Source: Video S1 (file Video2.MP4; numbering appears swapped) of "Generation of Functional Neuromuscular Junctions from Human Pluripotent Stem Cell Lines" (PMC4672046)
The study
The authors grow human pluripotent stem cells as floating spheres in neural induction medium for about 6 weeks, then dissociate spheres of all types and sizes, without selection, and plate the cells as a monolayer on polyornithine and laminin without bFGF. They ask what the neural and non-neural cells become.

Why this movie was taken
To observe living cells at the terminal differentiation stage. If it is Video S1, the cells come from a human embryonic stem cell line, about 7 days after FGF withdrawal. Single panel, phase contrast, no fluorescent marker, no drug or stimulation mentioned. No clock is printed; frame interval and duration are not stated for Video S1. Scale bar 100 µm.

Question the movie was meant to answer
What, if anything, do the different cells in this unstimulated culture do over the recording, and which cells do it?

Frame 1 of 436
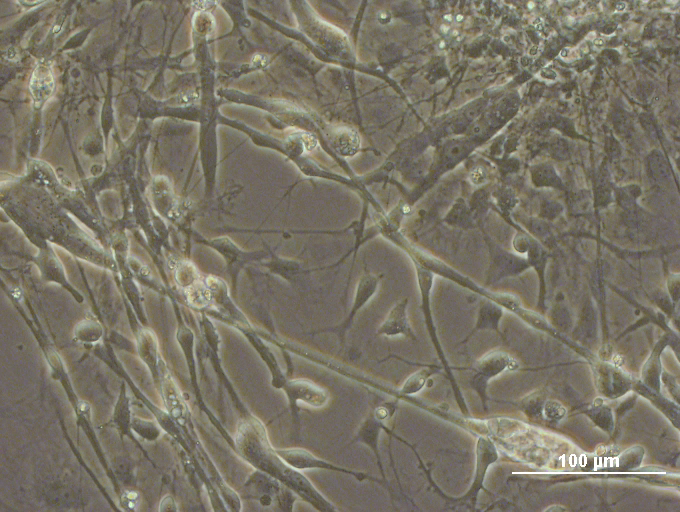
This is a mixed culture descended from human pluripotent cells: unsorted spheres were dissociated and plated on polyornithine-laminin, and the cells were left to differentiate without bFGF. In such cultures, laminin binds integrins and supports adhesion and neurite growth, while loss of FGF favours exit from the progenitor cycle. Because no spheres were selected, neural crest or mesodermal derivatives could sit beside neurons and glia.

Small pear-shaped or bipolar cells with compact, raised bodies and thin processes look like neurons or late progenitors. Flatter, polygonal cells spread beneath and between them, especially in the crowded area at upper right, and are probably glial or non-neural. Long, straight cables, some roughly 10 µm thick or more, span cell-poor gaps and meet at branch points. They could be neurite fascicles or elongated, possibly muscle-like cells, which phase contrast alone cannot settle. Their straightness suggests tension. One cable runs into a large, refractile swelling near the scale bar, perhaps a cell cluster or a swollen cell body.

The culture is well attached and interconnected, with scattered rounded, vesicle-filled cells that are probably dying. With no stimulus, any movement must arise from the cells themselves: migration, process remodelling or contraction. One still cannot show which, if any, is occurring.

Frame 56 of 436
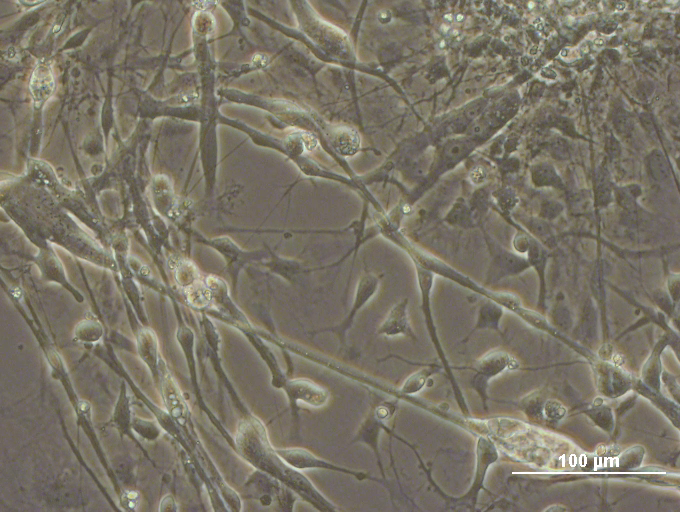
The culture shows no sustained change over this interval. The neuron-like cells keep their positions and fine processes, the thick cables stay under the same apparent tension between the same branch points, and even the rounded, vesicle-filled cells neither bleb further nor detach.

That stillness says something about time. At 30 min per frame, this stretch would cover more than a day, long enough for migrating cells to change places, as they plainly do in the study's own clocked six-day recording. None of that is visible here, so this is more probably a short, live recording, too brief for crawling or outgrowth to show.

Only fast behaviour, such as contraction, could then appear, and so far there is none: the cables, the swelling and the cells around them hold their places to within about half a micrometre in every frame. Neuronal firing would be invisible in phase contrast, so quiet shapes do not mean electrically silent cells. The cables' identity remains open.

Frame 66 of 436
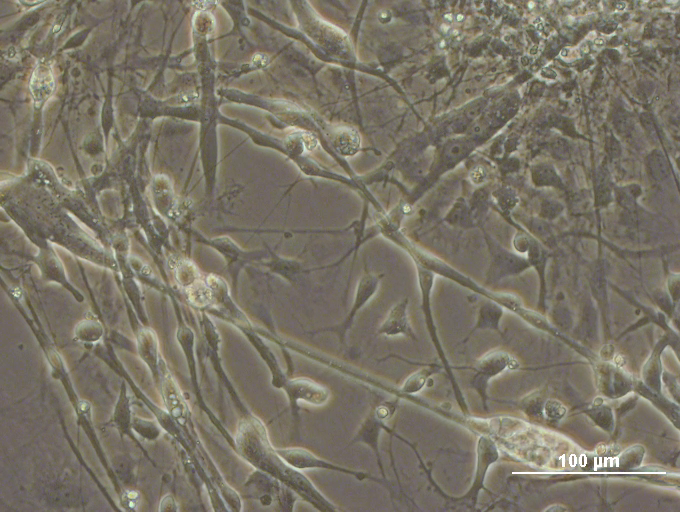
The culture stays mechanically quiet for almost all of these ten frames, and then a contraction just begins. Until the last frame the thick cables keep their length and branch points, and the large refractile swelling and the side branch reaching it hold their shape. In the last frame the swelling, the nearby junction of the second thick cable and the granules along that cable each shift by about 1 µm, and the rounded cells at the first cable's far end by about half a micrometre. The neuron-like cells between the cables do not move.

So small a step could still be the slip of an adhesion, but it starts in two cables within one frame, as active shortening would. Up to this point the cables' straightness probably reflected steady passive tension between adhesions, carried by the cytoskeleton. Neurite fascicles would look the same at rest, whereas a sudden pull of this kind points toward muscle-like cells.

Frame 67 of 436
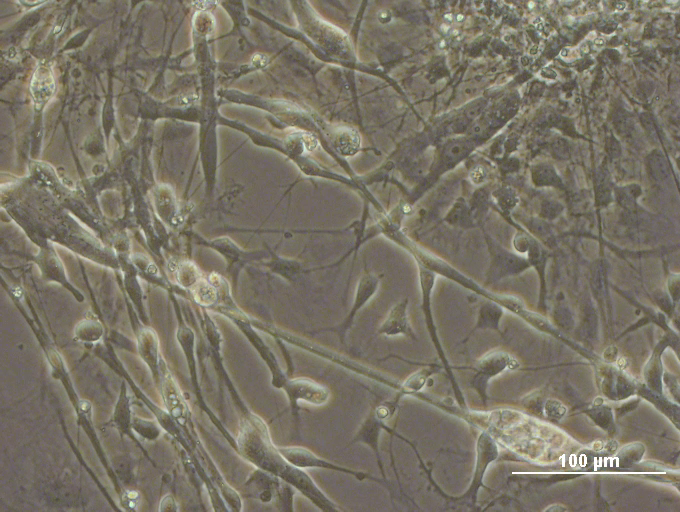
The contraction that had just begun now develops abruptly, with its largest step in this one frame. The rounded cells at the first cable's far end are drawn about 2 µm further toward the swelling. The swelling moves about 5 µm, partly toward the cable and partly sideways, becoming plumper as the whole cable swings toward the neighbouring one, as if a slack chain were pulled straight.

The first cable does not act alone. The second thick cable slides along its axis toward the junction beside the swelling, where cells have now moved nearly 4 µm. A bundle of cells beyond the first cable's far end, barely moving a frame ago, jumps nearly 6 µm toward that end. It moves more than the far end itself, so it is probably pulled by further contractile cells there. Neuron-like cells in the gap stay put, so this is not stage drift.

Fast, inward pulling favours muscle-like cells, probably myotubes, over neurite bundles. In muscle, membrane depolarisation releases calcium, which lets myosin pull on actin; whether these cells fired spontaneously or were driven by a neuron cannot be seen. Recoil after a lost adhesion is the main alternative, and relaxation would argue against it.

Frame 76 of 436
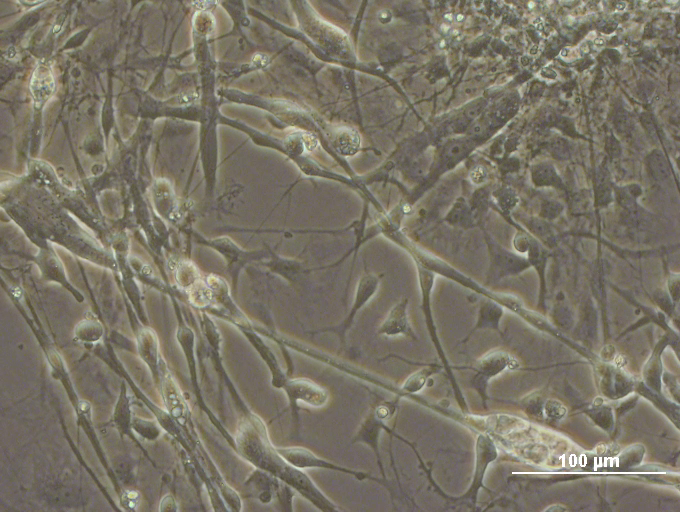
The contraction builds for a few more frames, peaks and then lets go. At the peak, two to five frames after the main step, the swelling and the bundle beyond the first cable's far end have each moved about 8 µm, the second cable's junction about 5 µm and the far-end cells between 3 and 4 µm. Release takes longer than the pull. Half of it is over about two to four frames after the peak, the bundle and far-end cells leading the swelling and the second cable's junction by roughly a frame, and most of it is done by now.

A fast pull followed by a slower release is what a muscle twitch would produce: calcium is pumped back into the sarcoplasmic reticulum, myosin lets go of actin, and stretched attachments draw the cells out again. Recoil from a broken adhesion should not reverse like this, so that alternative is now much weaker, and myotube-like cells are the best reading, though striations or muscle markers would be needed to prove it.

Both cables and the bundle pull and release together, while neuron-like cells in the gap stay still, so the event belongs to a set of linked or jointly triggered contractile cells. Its trigger, intrinsic or neuronal, remains unseen.

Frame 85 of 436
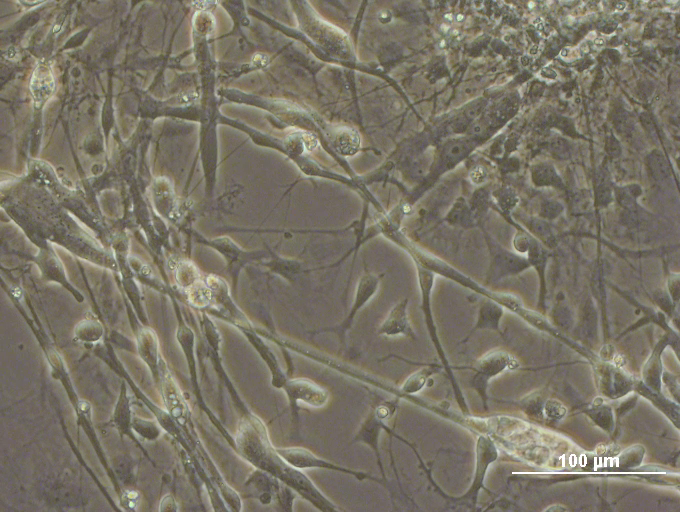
The muscle-like cells are now nearly at rest and show no second contraction over these nine frames. What remains is the slow tail of relaxation: the swelling, the second cable's junction and the bundle beyond the far end creep back by a further half to one micrometre, and all still sit about 1 µm short of their resting places.

So the cells made one twitch rather than entering a sustained contraction or a rapid beating rhythm, and their attachments survived the pull. A quick release followed by a slow tail is what viscoelastic attachments, or calcium falling slowly at the end, would give; the movie does not separate them. Between twitches, myosin is presumably mostly detached, leaving passive tension to hold the cables straight. Whether the pause reflects a slow, intrinsic pacemaker or sparse neuronal input cannot be told from one event.

Both cables and the bundle shared this twitch, so either several cells are contractile or one pulls the others through their junctions.

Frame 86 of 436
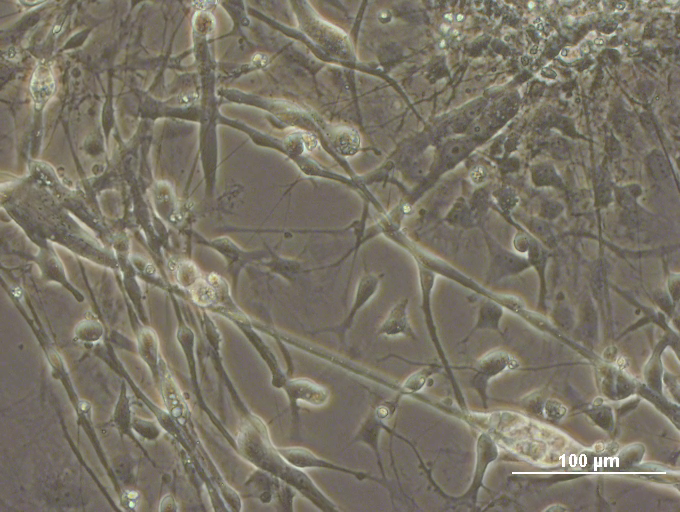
The muscle-like cells twitch again, about 20 frames after the first twitch began and before the last of its shortening had disappeared. In this first frame the rounded cells at the first cable's far end move about 1.5 µm toward the swelling, and the swelling itself about 3 µm toward the cable and sideways, as its contents bunch up. The second cable joins in once more, its junction sliding about 2 µm along its axis, and so does the bundle beyond the far end, by more than 2 µm. Nearby neuron-like cells stay put.

Repetition with the same geometry strengthens the reading of excitable, myotube-like cells with an intact contractile apparatus. A tug through the side branch would draw the second cable toward the swelling, whereas it slides along its own axis, so it is probably contracting itself or being pulled from beyond the junction. Two joint events make coincidence less likely; electrical coupling, shared neuronal input or a mechanical link could each join these cells.

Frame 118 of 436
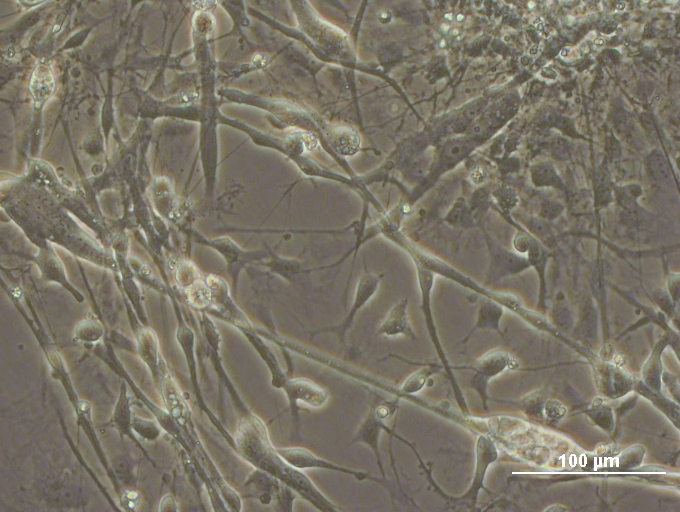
The second twitch runs its course and is reversed. It peaks two to three frames after it began, with the swelling and the bundle beyond the far end about 7 to 8 µm from rest, and is half released some three frames later, a little briefer than the first. Calcium is presumably cleared, myosin releases actin, and elastic tension re-extends the cells. Neuron-like cells in the gap keep their places.

About nine frames into the event the second cable does something on its own. While the first cable's far end, the bundle and the swelling go on relaxing, the cells at the second cable's junction reverse for two frames and slide about half a micrometre back toward contraction before relaxing again. The movement is small but smooth and absent from the first twitch. It suggests that a contractile cell lies in or just beyond that junction and can fire without the first unit, rather than being only towed by it.

No other twitch follows before the end of the interval, and the last micrometre of relaxation is very slow. The two joint twitches began 20 frames apart, so a wait of over 30 suggests irregular firing rather than a steady pacemaker.

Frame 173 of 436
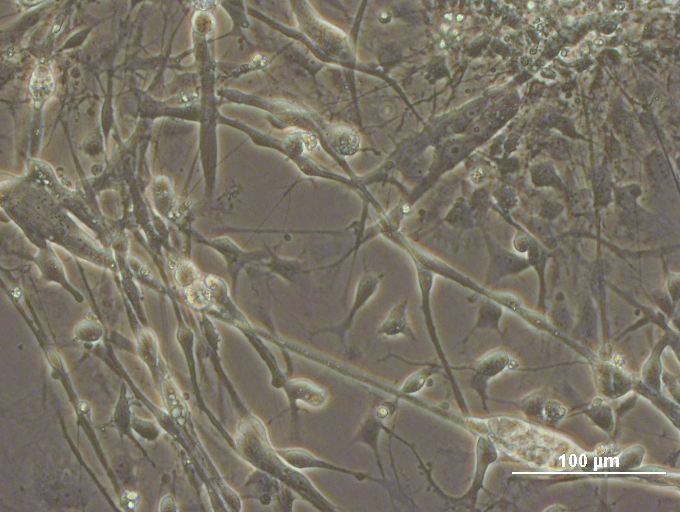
The contractile cells stay at rest, with no twitch in any of these 55 frames. The rounded cells at the first cable's far end hold their outward position and the swelling keeps its long, relaxed shape. Only a last creep of about half a micrometre remains in the swelling and the second cable's junction, the end of the slow relaxation. Because the cells return to their resting length, the two earlier pulls left no visible lasting slack or damage to the attachments.

The silence since the second joint twitch now exceeds 80 frames, against 20 between the two twitches and 65 before the first. Irregular, intermittent activity fits this better than a regular pacemaker. An immature muscle membrane that only occasionally drifts to threshold could produce it, as could sparse bursts from a neuron; neither is visible here.

The neuron-like cells and their fine processes also stay put, which still suits a recording too short for migration or outgrowth to show.

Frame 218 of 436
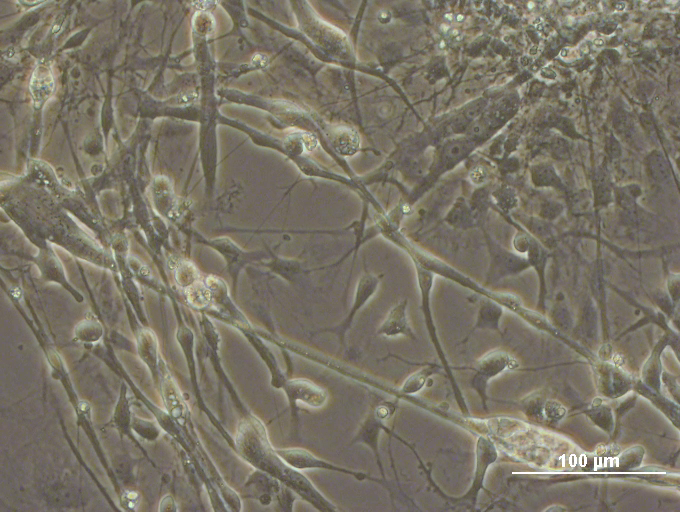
The contractile cells remain at rest, and no other cell starts to move in any frame of this stretch. The rounded cells at the first cable's far end stay in place, the swelling keeps its long, relaxed shape, and the second cable's junction is back within a fraction of a micrometre of where it began.

With no joint twitch for about 130 frames, the activity is sparse, and that bears on muscle type. Cardiomyocytes derived from pluripotent cells usually beat in a regular rhythm set by their own pacemaker currents, so two twitches followed by a long silence fit immature skeletal-type myotubes better, though this is an inference from timing alone. Myotubes grown from human pluripotent cells can contract spontaneously without added nerve cells (PMC5760720), so such a cell may wait for a chance depolarisation as readily as for neuronal input. Fatigue or damage after only two twitches seems unlikely, since resting length and attachments are unchanged, but only another twitch would show that the cells are still excitable.

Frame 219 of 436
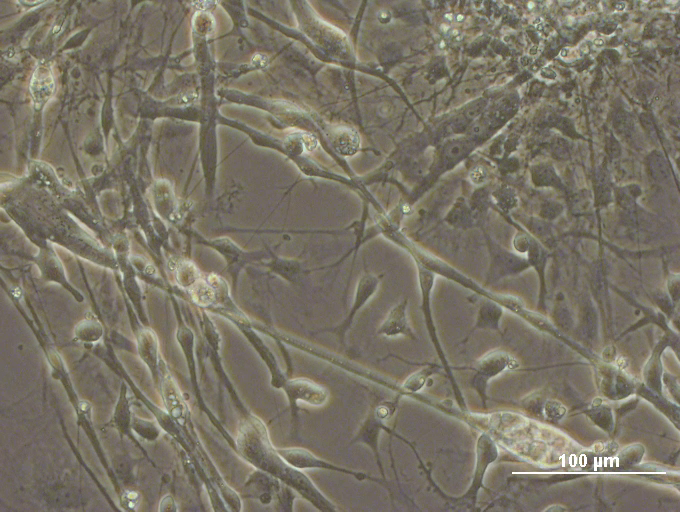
The muscle-like cells twitch a third time, after a silence that leaves 133 frames between onsets, so they were still excitable and the silence was not fatigue or damage. In this first frame the contraction is about half developed: the rounded cells at the first cable's far end move nearly 2 µm toward the swelling and the swelling about 4 µm toward the cable and sideways, turning plumper. Intervals of 20 and then 133 frames argue against a regular pacemaker.

The second cable responds in the same frame, its junction sliding about 3 µm along its axis. The bundle beyond the far end has moved only about 2 µm, a smaller part of its usual travel, so it appears to start a fraction of a frame later, as it did in the earlier twitches. Nearby neuron-like cells keep their places.

Three joint movements in three rare events make chance coincidence very unlikely. A short delay to the bundle could reflect conduction from cell to cell, a later neuronal input or slack taken up before it is pulled, and phase contrast cannot separate them.

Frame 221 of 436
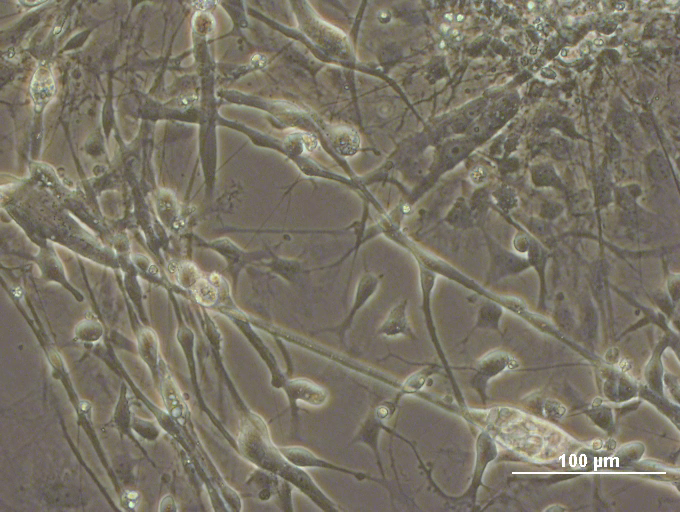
The third contraction builds to about its peak over these two frames, much as the first two did. The rounded cells at the first cable's far end are drawn another 1.5 µm toward the swelling, the swelling moves about 3 µm further and keeps its contents bunched, and the bundle beyond the far end catches up, now some 8 µm from rest. A pull that takes two or three frames to peak is what an ordinary twitch would give while calcium activates myosin and slack in the attachments is taken up; it needs no extra membrane spikes.

The second cable keeps sliding too, its junction by another 2 µm or so and the granules midway along it by nearly as much. Over the contraction so far, however, movement grows along the cable, from about 2 µm at its branch point to 4 µm midway and 5 µm at the junction, then falls to about 3 µm beyond it. The cable is therefore stretched toward the junction, and the shortening segment probably lies just past it. Nearby neuron-like cells in the gap stay put.

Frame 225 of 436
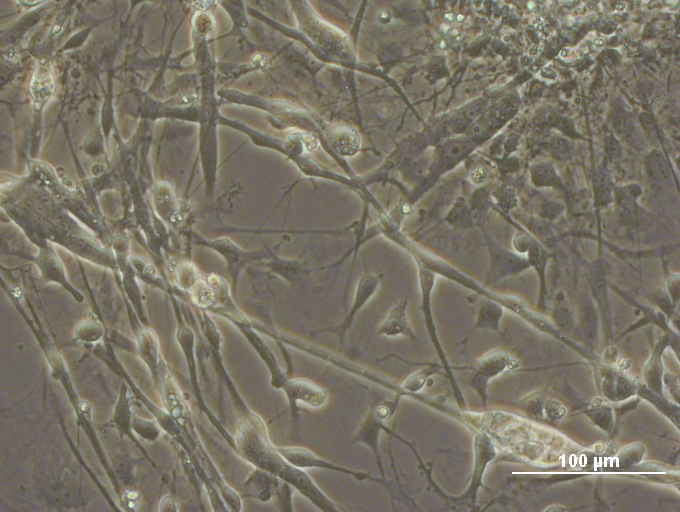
The third contraction now starts to release, so the first unit pulls for a few frames and lets go gradually, as it did before. After almost no change in the first frame, the swelling lengthens and flattens over the next three: its cable-side end moves back toward the cable, its contents spread out, and the small bodies at its opposite end edge away by 1–2 µm. The rounded cells at the cable's far end have recovered about half of their pull, and the bundle beyond them rather more, so relaxation is still incomplete and runs slightly ahead at that end. Presumably calcium is being pumped back into stores and bound myosin is letting go, while stretched attachments re-extend the cells.

The second cable's junction bodies also slide back along its axis, by about 1.5 µm. All these parts therefore loosen at roughly the same time as well as pulling together, which supports a link between them, though not whether it is electrical, neuronal or mechanical. Neuron-like cells in the gap stay put.

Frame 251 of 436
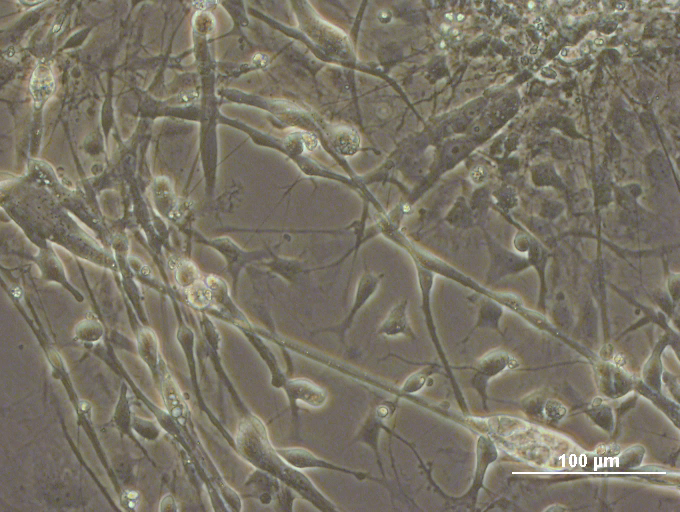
The third contraction now finishes relaxing, and the contractile cells return to within about 1 µm of rest. The rounded cells at the first cable's far end move outward by little more than another micrometre, the bundle beyond them and the second cable's junction by nearly 3 µm, and the swelling settles back into its long, slim shape. Most of this is done within about four frames; the rest is a slow tail like those after the earlier twitches, so no visible attachment has broken.

The second cable's junction and the swelling are half released together, about one frame after the far end and the bundle. That lag is small, and it does not set the second cable apart from the first unit. A slightly longer activation near the swelling, or softer attachments there, would look the same.

The cells then stay quiet, with no fourth twitch before the interval ends. Nearby neuron-like cells hold their positions throughout, so movement remains confined to the muscle-like cells and whatever they pull.

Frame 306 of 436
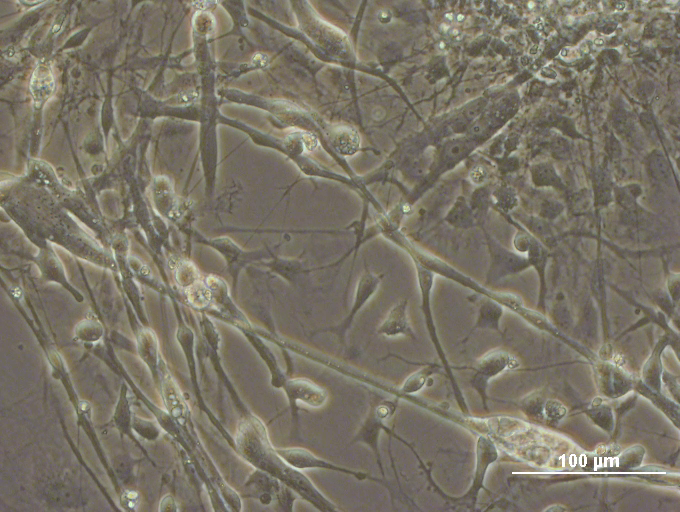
The contractile cells stay at rest in every frame, and no other cell begins to move. The rounded cells at the first cable's far end keep their outward position and the swelling stays long and slim. The swelling and the second cable's junction creep back by about another half micrometre, so the slow tail of the third relaxation lasts much longer than the twitch itself, as after the second.

About 87 frames have now passed since the third contraction began. The first was followed by another within 20 frames, but this one, of similar size, was not, so the activity does not come in pairs. Isolated, irregular firing fits better, as if an immature muscle membrane or a sparse neuronal input only occasionally reached threshold.

The neuron-like cells and their fine processes also hold still, which says nothing about their electrical activity.

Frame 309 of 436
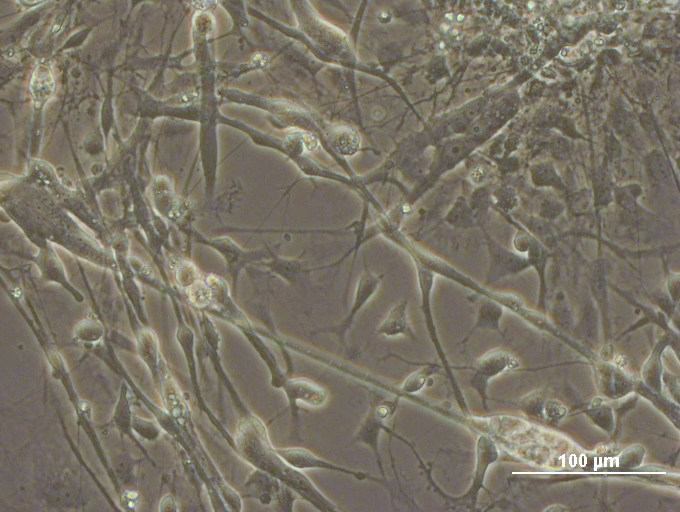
The contractile cells rest for two more frames and then, in the last one, begin a fourth contraction. The swelling and the second cable's junction each shift by about 1 µm and the rounded cells at the first cable's far end by about half a micrometre, while the bundle beyond that end has not yet moved. The neuron-like cells in the gap stay still.

There is no slow creep or gradual shortening beforehand: up to the frame before, nothing moves by more than a tenth of a micrometre. The cells thus go from rest to pulling within one frame, as expected if a membrane spike released stored calcium, though neither is visible here. The pull starts at the swelling and the second cable, with the bundle following, the same order as in the first contraction. That order suggests an origin near the swelling, but it does not distinguish intrinsic excitability from sparse neuronal input.

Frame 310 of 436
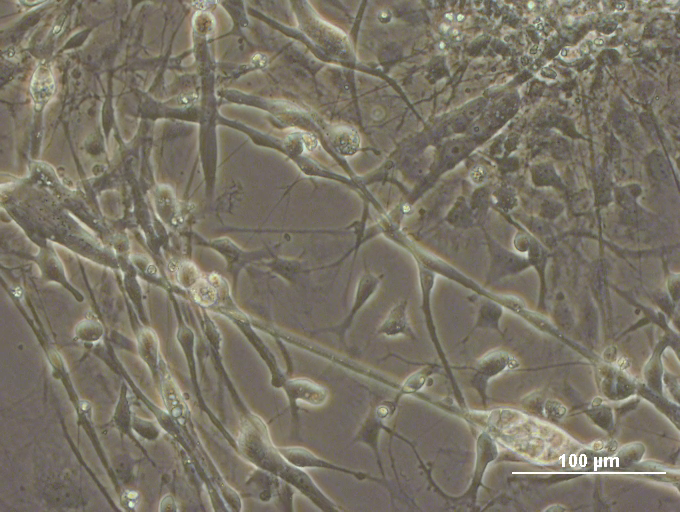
The fourth contraction now makes its main step. The rounded cells at the first cable's far end are drawn about 2 µm further toward the swelling, the swelling moves about 4 µm toward the cable and sideways, becoming plumper, and the small bodies at its opposite end are pulled in too. With no creep beforehand, this looks like a triggered, all-or-none event, presumably a membrane spike releasing stored calcium. Onsets 20, 133 and 90 frames apart confirm irregular firing.

The second cable's junction slides another 2 µm or so along its axis in the same frame, and the bundle beyond the far end, still at rest a frame ago, jumps about 5 µm. Nearby neuron-like cells stay put. The second cable has moved in all four twitches, which makes coupling or a shared trigger far likelier than coincidence. Granules midway along it move nearly as far as the junction bodies, as if the cable were towed from that end. Whether the link is electrical, neuronal or mechanical remains open.

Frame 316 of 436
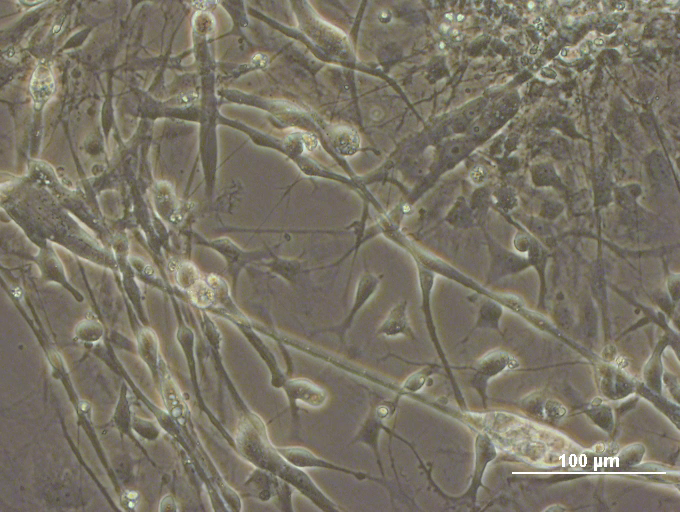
The fourth contraction goes on to its peak and then relaxes. It builds for one to four more frames, until the bundle beyond the far end and the swelling are about 8 µm from rest, so its rise resembles those of the other three. By now the far-end cells and the bundle have given back more than half of their pull, the swelling and the second cable's junction about half.

The swelling and junction stay pulled about a frame less than in the third contraction, and the junction moves about 1 µm less. Contractions therefore vary only modestly. Slightly less calcium, or fewer cells taking part, could explain this, but neither can be seen here.

The junction releases along with the swelling, not after it, so there is no sign of a separately slow partner at that end. Neuron-like cells in the gap stay put, so they neither contract nor are towed.

